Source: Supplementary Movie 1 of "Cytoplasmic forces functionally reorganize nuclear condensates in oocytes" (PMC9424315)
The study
The authors film living mouse oocytes taken from ovarian follicles and kept arrested in prophase I, and test how forces from the cytoskeleton in the cytoplasm relate to the inside of the nucleus, at different growth stages and in mutants.

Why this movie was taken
It is part of the basic description of cytoplasmic motion. Three oocytes are shown side by side in bright-field, with no fluorescent marker. Left: Control NSN (non-surrounded nucleolus, a stage named for its chromatin arrangement), a still-growing oocyte from a mid-antral follicle. Centre: Control SN (surrounded nucleolus), fully grown. Right: FMN2-/- SN, a fully grown oocyte lacking Formin2, a protein that nucleates actin filaments. The paper identifies nuclei, and nucleoli inside them, in these bright-field images. Single focal plane, one frame every 0.5 s; the printed clock (min:s) runs from 00:00 to 01:37. Scale bar probably 5 µm, as in the other movies; its length is not confirmed for this one.

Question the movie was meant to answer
How does short-timescale motion of the cytoplasm compare between a growing oocyte, a fully grown oocyte and a fully grown Formin2 mutant?

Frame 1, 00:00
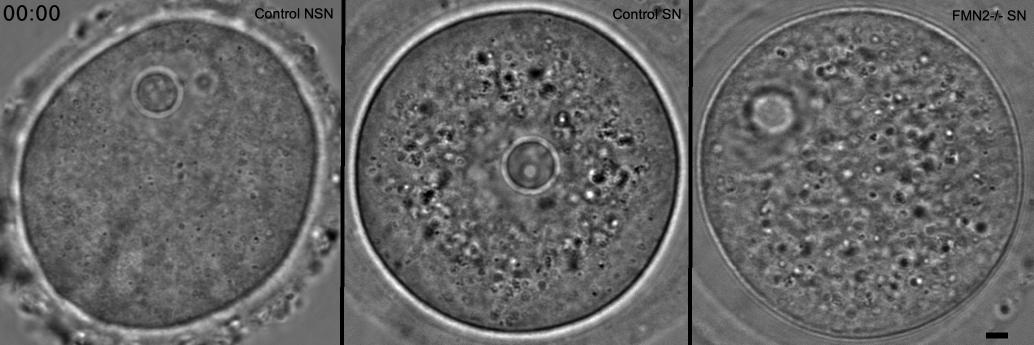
These are three living mouse oocytes held in prophase I, each with an intact nucleus. A 5 µm scale bar makes the fully grown control about 76 µm across, as expected for a mouse oocyte, so that scale is reasonable. The conspicuous ringed sphere, about 10 µm wide, is best read as the nucleolus; the nucleus is the fainter, organelle-poor area around it, clearest in Control SN. The NSN/SN chromatin difference itself is not resolved without a DNA label.

In earlier work on mouse oocytes, Formin2 helps nucleate a dynamic cytoplasmic actin mesh from vesicles that myosin V moves; this activity stirs the cytoplasm beyond thermal motion and centres the nucleus [PMC7054987]. The organelles, probably vesicles, lipid droplets and mitochondrial clusters, serve here as natural tracers of those forces.

The growing oocyte has finely granular cytoplasm and a peripheral nucleus holding two nucleoli, a main one and a smaller companion; the authors also describe two here. The fully grown control carries coarse organelle clusters around a near-central nucleus and a clearer cortical zone. The mutant is also full of granules, but more scattered, and its nucleolus lies near the cortex, consistent with failed centring without Formin2, although a single plane can mislead about position. One frame cannot reveal motion; the test is how far these organelles and nucleoli move over seconds.

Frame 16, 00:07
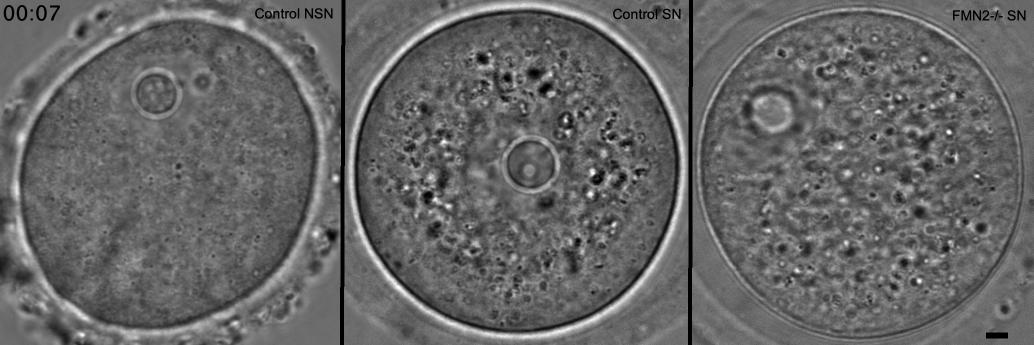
In the fully grown control, organelles are shuffled locally within seconds while the cell's overall layout holds. Beside the nuclear region, a refractile organelle gains a close neighbour between about 2 and 4 s, and the dark clusters farther out change shape and contrast. The new neighbour may have moved in from the side or risen into focus, so its path and speed cannot be read from one plane. Active stirring by the Formin2-dependent actin mesh and its myosin-driven vesicles is a plausible cause, but thermal jostling contributes too.

The nucleolus moves by less than about 0.2 µm, and its pale inner body by about 0.3 µm within it, so these brief pushes largely average out on a large nucleus.

In the mutant, granules keep their positions almost exactly, which fits weaker stirring without Formin2. The growing oocyte is not quiet: its fine granules rearrange at least as much as the control's clusters over these seven seconds (pattern correlation 0.62 against 0.69, with 0.97 in the mutant), and its main nucleolus shifts by about 0.3 µm. Small granules are displaced farther by the same forces, so this does not show that the growing cytoplasm is stirred harder.

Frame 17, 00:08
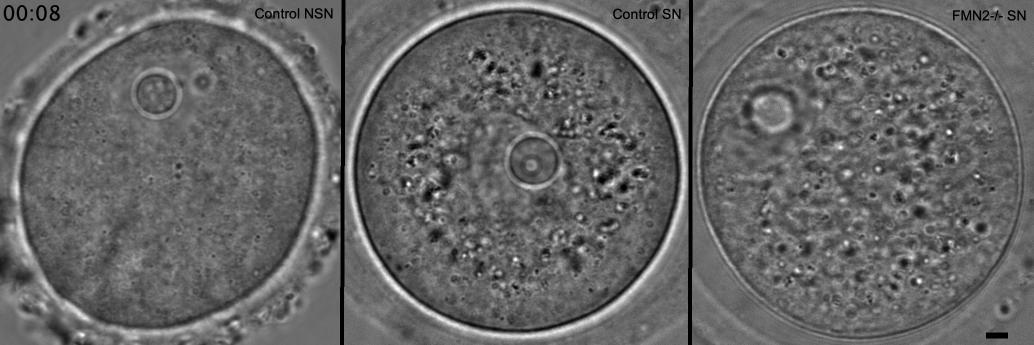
Within a single half-second step, the fully grown control's organelles appear redrawn everywhere at once, and its nucleolus appears about 1 µm away with its pale inner body. The pattern correlation between successive frames, normally about 0.98, drops to 0.34. No cytoplasmic process known in these cells could rearrange the whole interior so fast: the preceding seven seconds changed it much less.

The cell edge holds still, so the oocyte did not drift, and the other two cells run on without a break at the same instant. The image in this panel therefore most likely belongs to another moment, or another focal plane, than the frames before it. Neither the organelle changes nor the nucleolar displacement should be counted as stirring, and the clearer nuclear border beside the nucleolus is likewise not an event of this second.

The growing oocyte and mutant change only by their usual small amounts, so the movement of the cytoplasm has not visibly altered here.

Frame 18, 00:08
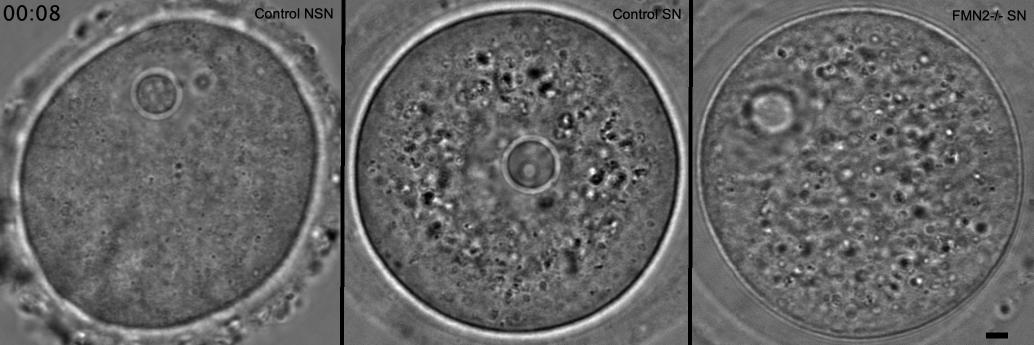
The fully grown control is back in the layout it had before the odd frame at 00:08, and its cytoplasm has barely changed. The two dark clusters above the nucleus, the refractile organelle with its close neighbour and the ringed nucleolus all reappear in their former places, within about 0.1 µm for the nucleolus. The dark body just below the nucleolus is back as well, and the nuclear border has faded to its earlier state.

The frame before was thus a single out-of-place image in this panel, not a burst of stirring followed by recovery: mechanical pushes could not scatter every organelle and then restore each of them within a second. The one-micrometre nucleolar shift was not real movement in this sequence.

Across the frames on either side of it, the control's organelles keep up the slow shuffling seen over the first seven seconds. The growing oocyte and mutant run on unbroken, so comparison of the three cells remains sound once that one image is left out.

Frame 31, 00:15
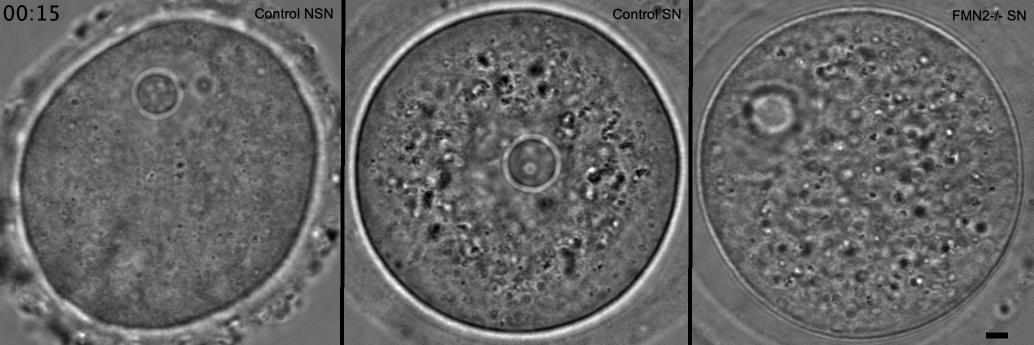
The fully grown control is stirring its cytoplasm gradually, organelle by organelle. Between nucleus and cortex, one of two neighbouring dark clusters shrinks and loses its bright partner between about 10 and 12 s, while the cluster beside them gains contrast. Near the nucleolus, a refractile pair changes shape, and across the nucleus a dark body grows bolder. Most clusters can still be matched after seven seconds.

The nucleolus also moves, by about 0.35 µm at the 5 µm scale, while the cell edge stays fixed. Local pushes on the nucleus, active or thermal, could produce this, as could movement inside the nucleus.

Mutant granules keep their positions and spacing over the same seconds, which fits weaker stirring without Formin2. The growing oocyte again rearranges its fine granules about as much as the control rearranges its clusters. Inside its nucleus, the companion nucleolus slides about 0.7 µm part-way around the main one, which itself moves only about 0.2 µm. The distance between them is kept, as if both were held in the nuclear interior that is turning or shearing slightly.

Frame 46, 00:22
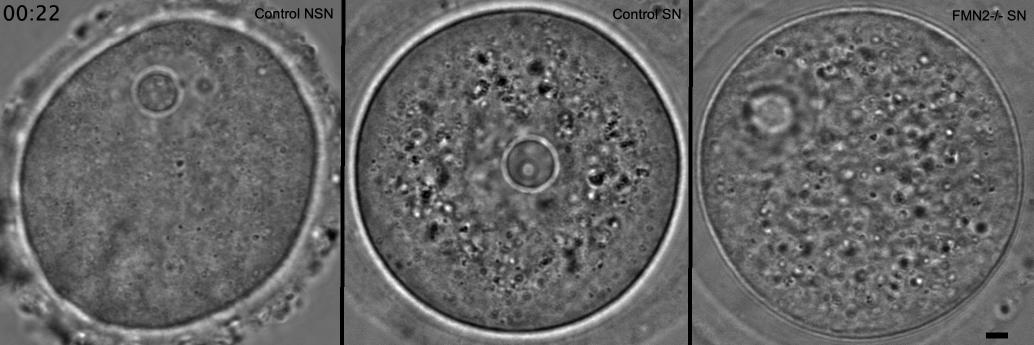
The fully grown control keeps remodelling its organelle clusters piecemeal. Beside the nuclear region, one cluster tightens into a compact dark body by about 19 s as its bright partner shrinks. A refractile organelle nearer the nucleolus loses contrast, and a dark cluster farther toward the cortex breaks up or leaves the focal plane. Their neighbours stay matchable, so this is local rearrangement rather than bulk flow.

The nucleolus drifts about 0.4 µm back toward where it lay near 8 s, carrying its inner body along. Out and back within fifteen seconds fits random pushes more than directed transport. They may be transmitted from the cytoplasm, but movement within the nucleus could also produce this, and the nuclear border is too faint to tell which moved.

The mutant's granules hold their places, although its nucleolus drifts by 0.2-0.3 µm. The growing oocyte's main nucleolus shifts about 0.35 µm while its companion hardly follows, so the two nucleoli move partly independently. Its fine granules keep turning over.

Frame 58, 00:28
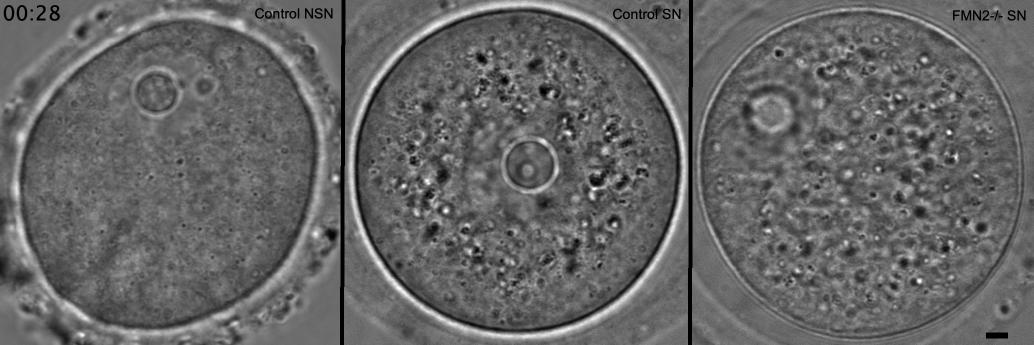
The fully grown control goes on remodelling its organelle clusters while its nucleolus creeps more slowly. Between nucleus and cortex, one compact cluster loosens and loses its bright core, while its neighbour becomes an elongated dark body with a bright partner; a third, nearer the nucleolus, changes from rounded to ragged. The nucleolus moves by only about 0.2 µm, carrying its inner body. Such uneven, small displacements fit brief, randomly directed pushes, from actin-driven stirring or thermal motion, but neither source can be identified here.

In the growing oocyte, the main nucleolus shifts about 0.25 µm. Its companion keeps its ringed outline and a pale centre throughout, as expected of a small nucleolus, and shows no change of state. The fine granules around the nucleus again rearrange as fast as the control's clusters.

The mutant's granules and nucleolus keep their places, consistent with weak stirring without Formin2.

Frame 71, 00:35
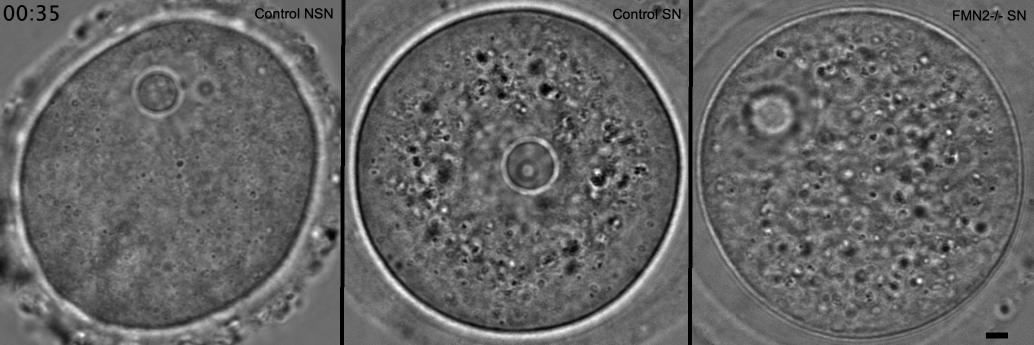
The fully grown control keeps reworking its organelle clusters in place. Between nucleus and cortex, the elongated dark cluster draws into a compact body by about 32 s as its bright partner dims, then the partner brightens again on the same side. This suggests that its organelles turn or slide past one another, or tilt through the focal plane, rather than travel. A refractile organelle near the nuclear region shrinks over the same seconds. Such back-and-forth changes fit randomly directed pushes, but cannot by themselves separate actin-driven from thermal ones. The nucleolus continues its slow creep, by about 0.2 µm.

In the growing oocyte, the main nucleolus moves about 0.3 µm and the companion about 0.6 µm, again swinging farther around it at an unchanged distance. Both keep their ringed outlines.

Mutant granules can be matched almost one for one, still consistent with weak stirring without Formin2. Its nucleolus nevertheless shifts by about 0.3 µm relative to the still granules beside it, so the mutant nucleus is not entirely immobile inside, or as a whole.

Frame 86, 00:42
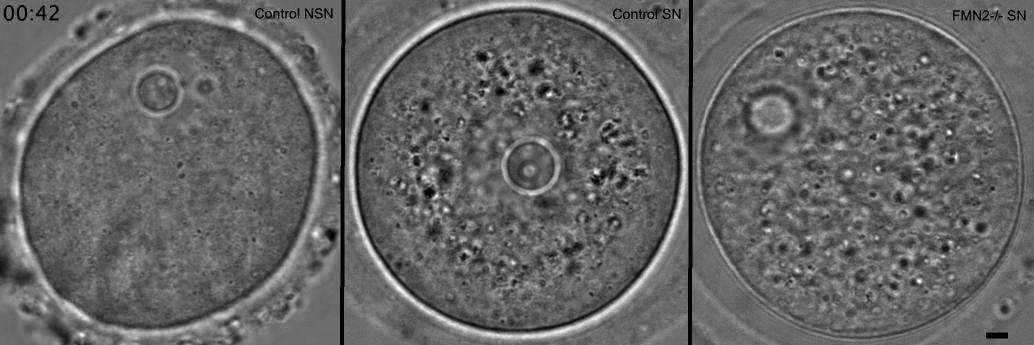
The fully grown control keeps reworking its organelle clusters in place at a steady pace. On one side of the nuclear region a dark cluster gains contrast and a diffuse body nearer the cortex becomes compact, while across the nucleus the compact cluster with the bright partner turns ragged. Above the nucleus, another cluster keeps its bright partner, which dims slightly near 40 s and is strong again by 42 s, suggesting a small turn or tilt. Most clusters remain matchable, and no moment stands out as a burst.

The nucleolus and its inner body move by only about 0.2 µm in seven seconds, so local pushes, active or thermal, leave little net displacement on so large a body.

In the growing oocyte, one of the conspicuous dark granules fades, probably by leaving the focal plane, while the main nucleolus shifts about 0.2 µm; the finer granules turn over throughout the cytoplasm. Mutant granules again keep their arrangement, consistent with weaker stirring without Formin2, though one cell cannot establish the cause.

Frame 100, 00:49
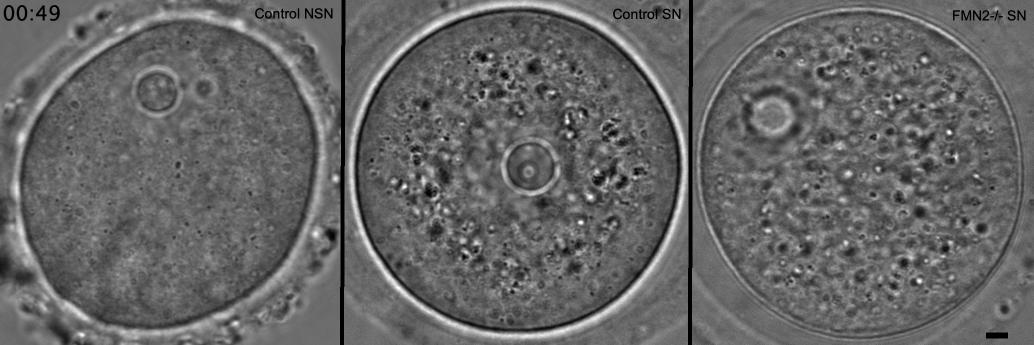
The fully grown control keeps turning over its organelle clusters, with different clusters changing at different times. Beside the nuclear region, a refractile group gradually gains an elongated bright core. Toward the cortex, another cluster's bright partner weakens from about 47 s. Across the nucleus, a compact dark cluster becomes bright-rimmed around 46 s, then loses contrast. This staggered timing suggests independent local pushes or turning more than a single refocus, although active and thermal forces still cannot be separated.

The nucleolus makes a brief excursion of about 0.2 µm and is back by 49 s. It is not simply at rest, however: since 22 s its slow creep has added up to about 0.5 µm, too gradual to notice over a few seconds. Its inner body looks more ring-like, which a slight tilt or change of depth could explain.

In the growing oocyte, the dark granule that had faded regains contrast, so that fading was probably a small vertical movement or focus change rather than loss. The mutant's granules keep their arrangement, still fitting weaker stirring without Formin2, while its nucleolus drifts by another 0.3 µm or so.

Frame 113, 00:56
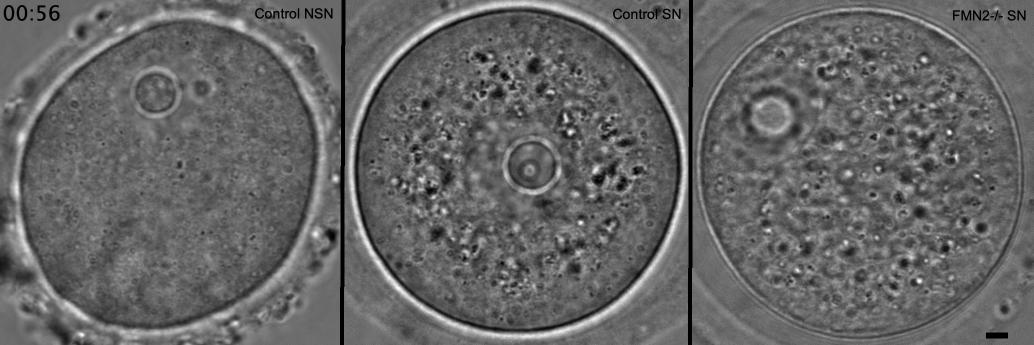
The fully grown control's nucleolus moves faster than in the preceding intervals, by about 0.4 µm at the 5 µm scale, toward one of the refractile organelle groups, carrying its inner body along. A dark organelle and a bright one on its other flank stay in place, so this is not whole-cell drift. It also partly reverses the slow creep of the previous half-minute. Changing direction and speed in this way suits random pushes reaching the nucleus, though movement within the nucleus or a slight tilt could also explain it. In other mouse oocytes, oil droplets move diffusively in the same manner and become almost immobile when actin is depolymerised [PMC7054987].

Around it, organelle clusters keep rearranging piecemeal. One below the nucleus draws into an elongated bright-and-dark body by about 54 s, then loses that form, while a dark cluster beside the nuclear region loses contrast.

The growing oocyte's main nucleolus and its companion each move 0.4-0.5 µm in the same direction, as if the nucleus shifted as a whole. The mutant's nucleolus moves by less than 0.2 µm and its granules remain matchable, still fitting weaker stirring without Formin2.

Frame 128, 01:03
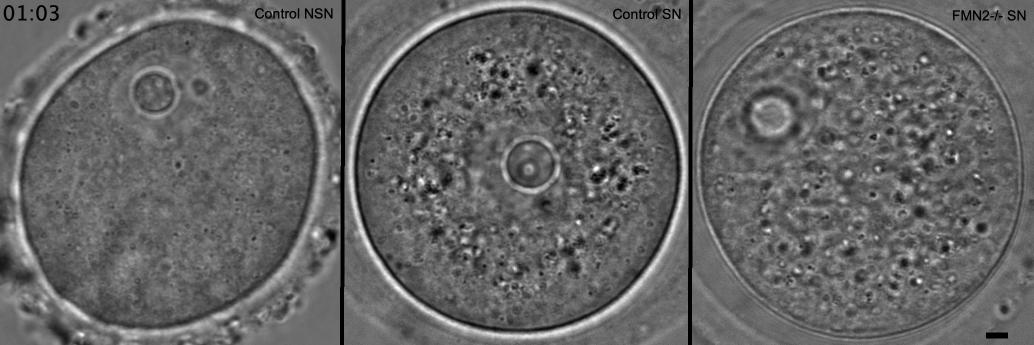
The fully grown control continues its piecemeal stirring, clearest in a refractile organelle pair beside the nuclear region. The pair keeps its bright cores until about 01:01, then breaks into dim fragments by 01:03, while a dark cluster toward the cortex gains a bright partner and a diffuse dark body just below the nucleolus darkens. Organelles probably separate, turn or leave the focal plane as local pushes act on them.

The control's nucleolus slides about 0.4 µm, carrying its inner body. The cell edge moves by no more than about 0.05 µm, so this is not drift of the whole cell. A bright granule outside the nucleus shifts in a similar direction, so the nucleus and nearby cytoplasm may be moving together.

In the growing oocyte, the main nucleolus and its companion each move about 0.3 µm, but in different directions, so the companion starts to swing back around the main one at an unchanged distance. The mutant's nucleolus and granules keep their places, still consistent with weaker stirring without Formin2.

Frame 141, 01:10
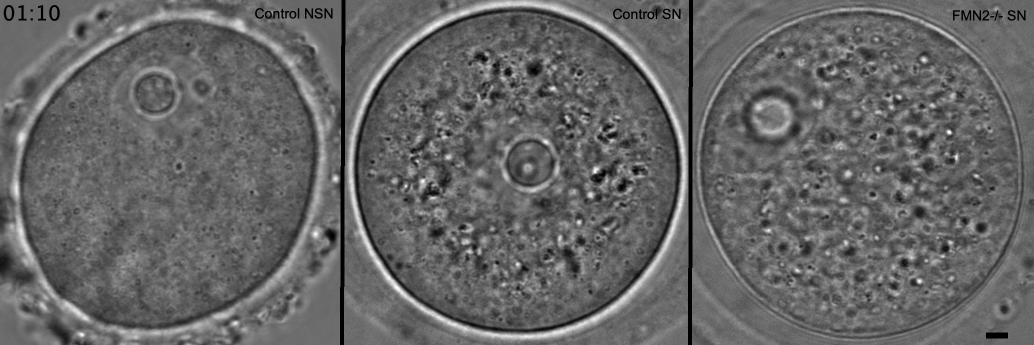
The fully grown control keeps reworking its organelle clusters piecemeal while its nucleolus goes on moving. On one flank of the nuclear region, a loose dark cluster condenses into a compact refractile body by about 01:07 and then changes shape. Above the nucleus, the bright crescent beside a dark cluster shrinks gradually over the whole interval. The body just below the nucleolus, which had darkened by 01:03, turns diffuse again within seconds, so its darkening was probably a brief passage through focus or a turn, not lasting accumulation. These staggered changes suit local pushes, active or thermal, better than a single refocus.

The nucleolus travels another 0.3 µm or so in nearly the same direction as before, with its inner body, while the cell edge stays fixed. A random walk can keep one direction for several seconds, so this need not mean directed transport.

Mutant granules remain matchable, again fitting weaker stirring without Formin2. The growing oocyte's two nucleoli keep their distance from each other, and its fine granules continue to rearrange around them.

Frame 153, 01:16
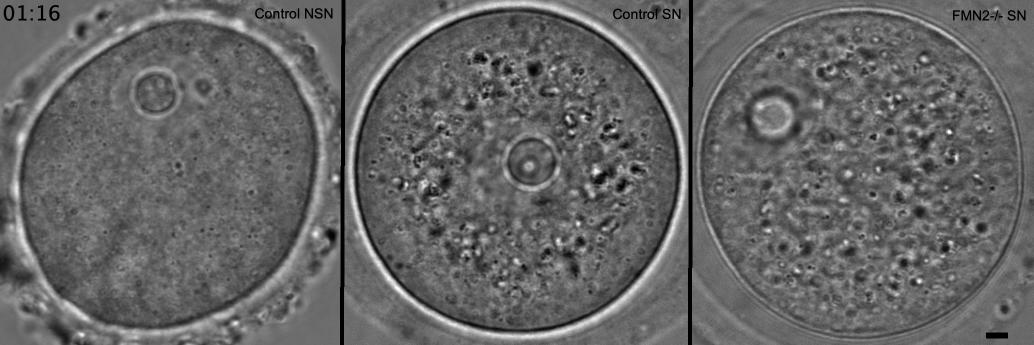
The fully grown control keeps turning over its organelle clusters one at a time, and its nucleolus takes another clear displacement. Beside the nucleus, a refractile group develops an elongated bright core by about 01:13 and keeps it. Above the nucleus, the bright organelle that had been shrinking lengthens over the same seconds, then dims by 01:16. Toward the cortex, one compact cluster loses its bright partner late in the interval, and across the nucleus a dark cluster fades. These gains and losses again look like organelles turning or crossing the focal plane under local pushes, active or thermal.

The nucleolus shifts by about 0.4 µm, bringing its movement since 00:56 to about 0.7 µm, while the cell edge stays fixed. Its inner body becomes more sharply ringed around 01:13, then softens in nearly the same relative place, so a slight tilt or depth change is also likely.

In the growing oocyte, the two nucleoli keep their distance. Mutant granules remain matchable, again consistent with weaker stirring without Formin2, although the mutant nucleolus shifts by about 0.3 µm beside them.

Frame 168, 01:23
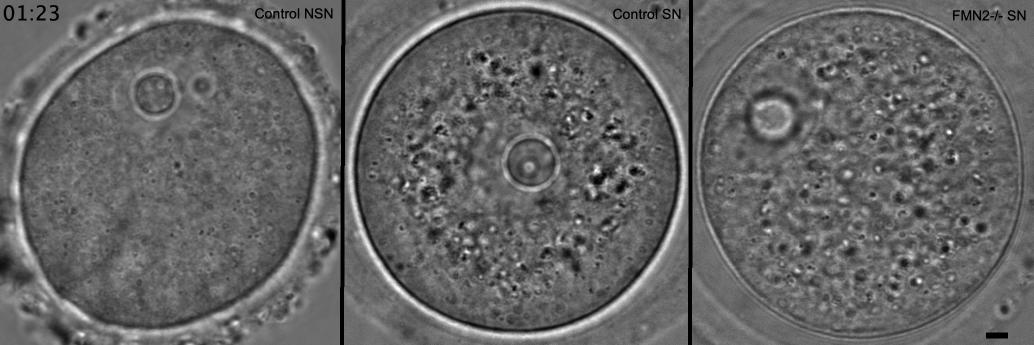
The fully grown control keeps shuffling organelles around a nucleolus that now shows little net shift, about 0.15 µm. Above the nucleus, the elongated bright organelle loses its core by about 01:20. Beside the nucleus, the lower member of the refractile pair fades over the following seconds, the upper one's bright core shrinks to a small bright spot, and their neighbour brightens. These staggered changes again fit local pushes or turning, whether active or thermal.

The nuclear border opposite the nucleolus becomes clearer from about 01:20, framed by dark material. The nuclear envelope may have flexed or tilted there under cytoplasmic pushes, but a small depth change could do the same.

In the growing oocyte, the companion nucleolus moves about 0.4 µm, swinging back around the main one at an unchanged distance; its outline, irregular at 01:16, is round again by 01:20. That outline change may reflect material passing over it or a small vertical movement. Mutant granules remain matchable, consistent with weaker stirring without Formin2.

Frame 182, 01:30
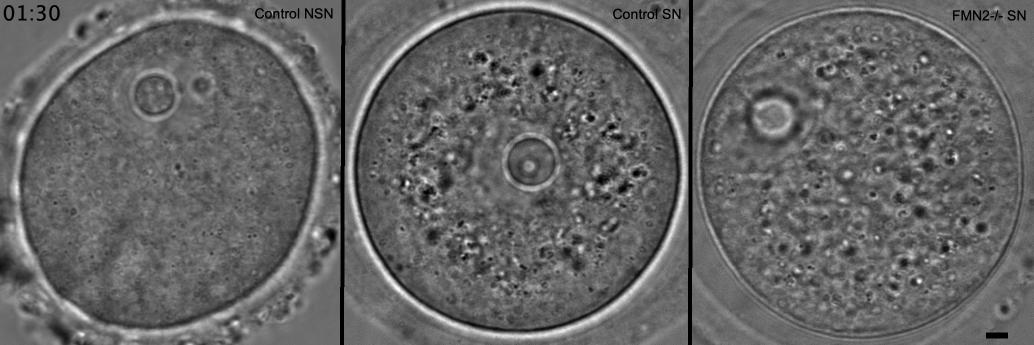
The fully grown control keeps turning over its organelle clusters around a nearly resting nucleolus, with no new kind of motion. Beside the nucleus, the upper member of the refractile pair keeps its small bright core until about 01:26, then dims steadily and is weak by 01:30. Above the nucleus, a cluster gains a bright partner over the last few seconds. A small bright granule below the nucleolus fades by about 01:26, and the diffuse dark body nearby weakens more gradually. These staggered changes again fit local pushes, active or thermal.

The nucleolus and its inner body end within about 0.15 µm of where they began. The dark material along the opposite nuclear border is clearest around 01:27, then softens, so any flexing there was small and reversible, or only a depth change.

The growing oocyte's companion stays sharply ringed and swings back a little farther around the main nucleolus, close to the position it held at the start. Mutant granules remain matchable, consistent with weaker stirring without Formin2.

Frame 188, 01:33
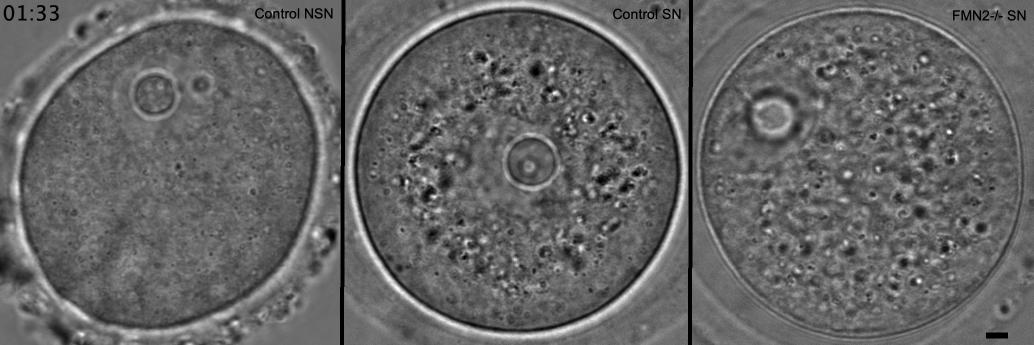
The fully grown control makes only small organelle rearrangements over these three seconds, so most clusters can be matched from start to finish. Above the nucleus, the cluster with a bright partner keeps it, and the bright core grows slightly by 01:33, while the neighbouring refractile organelle closer to the nucleus also keeps its core. A faint line along the nuclear border above the nucleolus becomes slightly easier to see, which could be a small flexing of the envelope or a change of depth. The nucleolus and its inner body stay put, so any pushes on the nucleus leave no visible net shift.

That so much persists over three seconds, against the larger turnover in the longer intervals, suggests that small displacements accumulate gradually. This is expected of random stirring, but thermal motion would also do it.

Even over so short an interval the three cells differ: the mutant's granule pattern is almost unchanged, the control's has altered a little, and the growing oocyte's fine granules have altered somewhat more. The growing oocyte's two nucleoli keep their spacing.

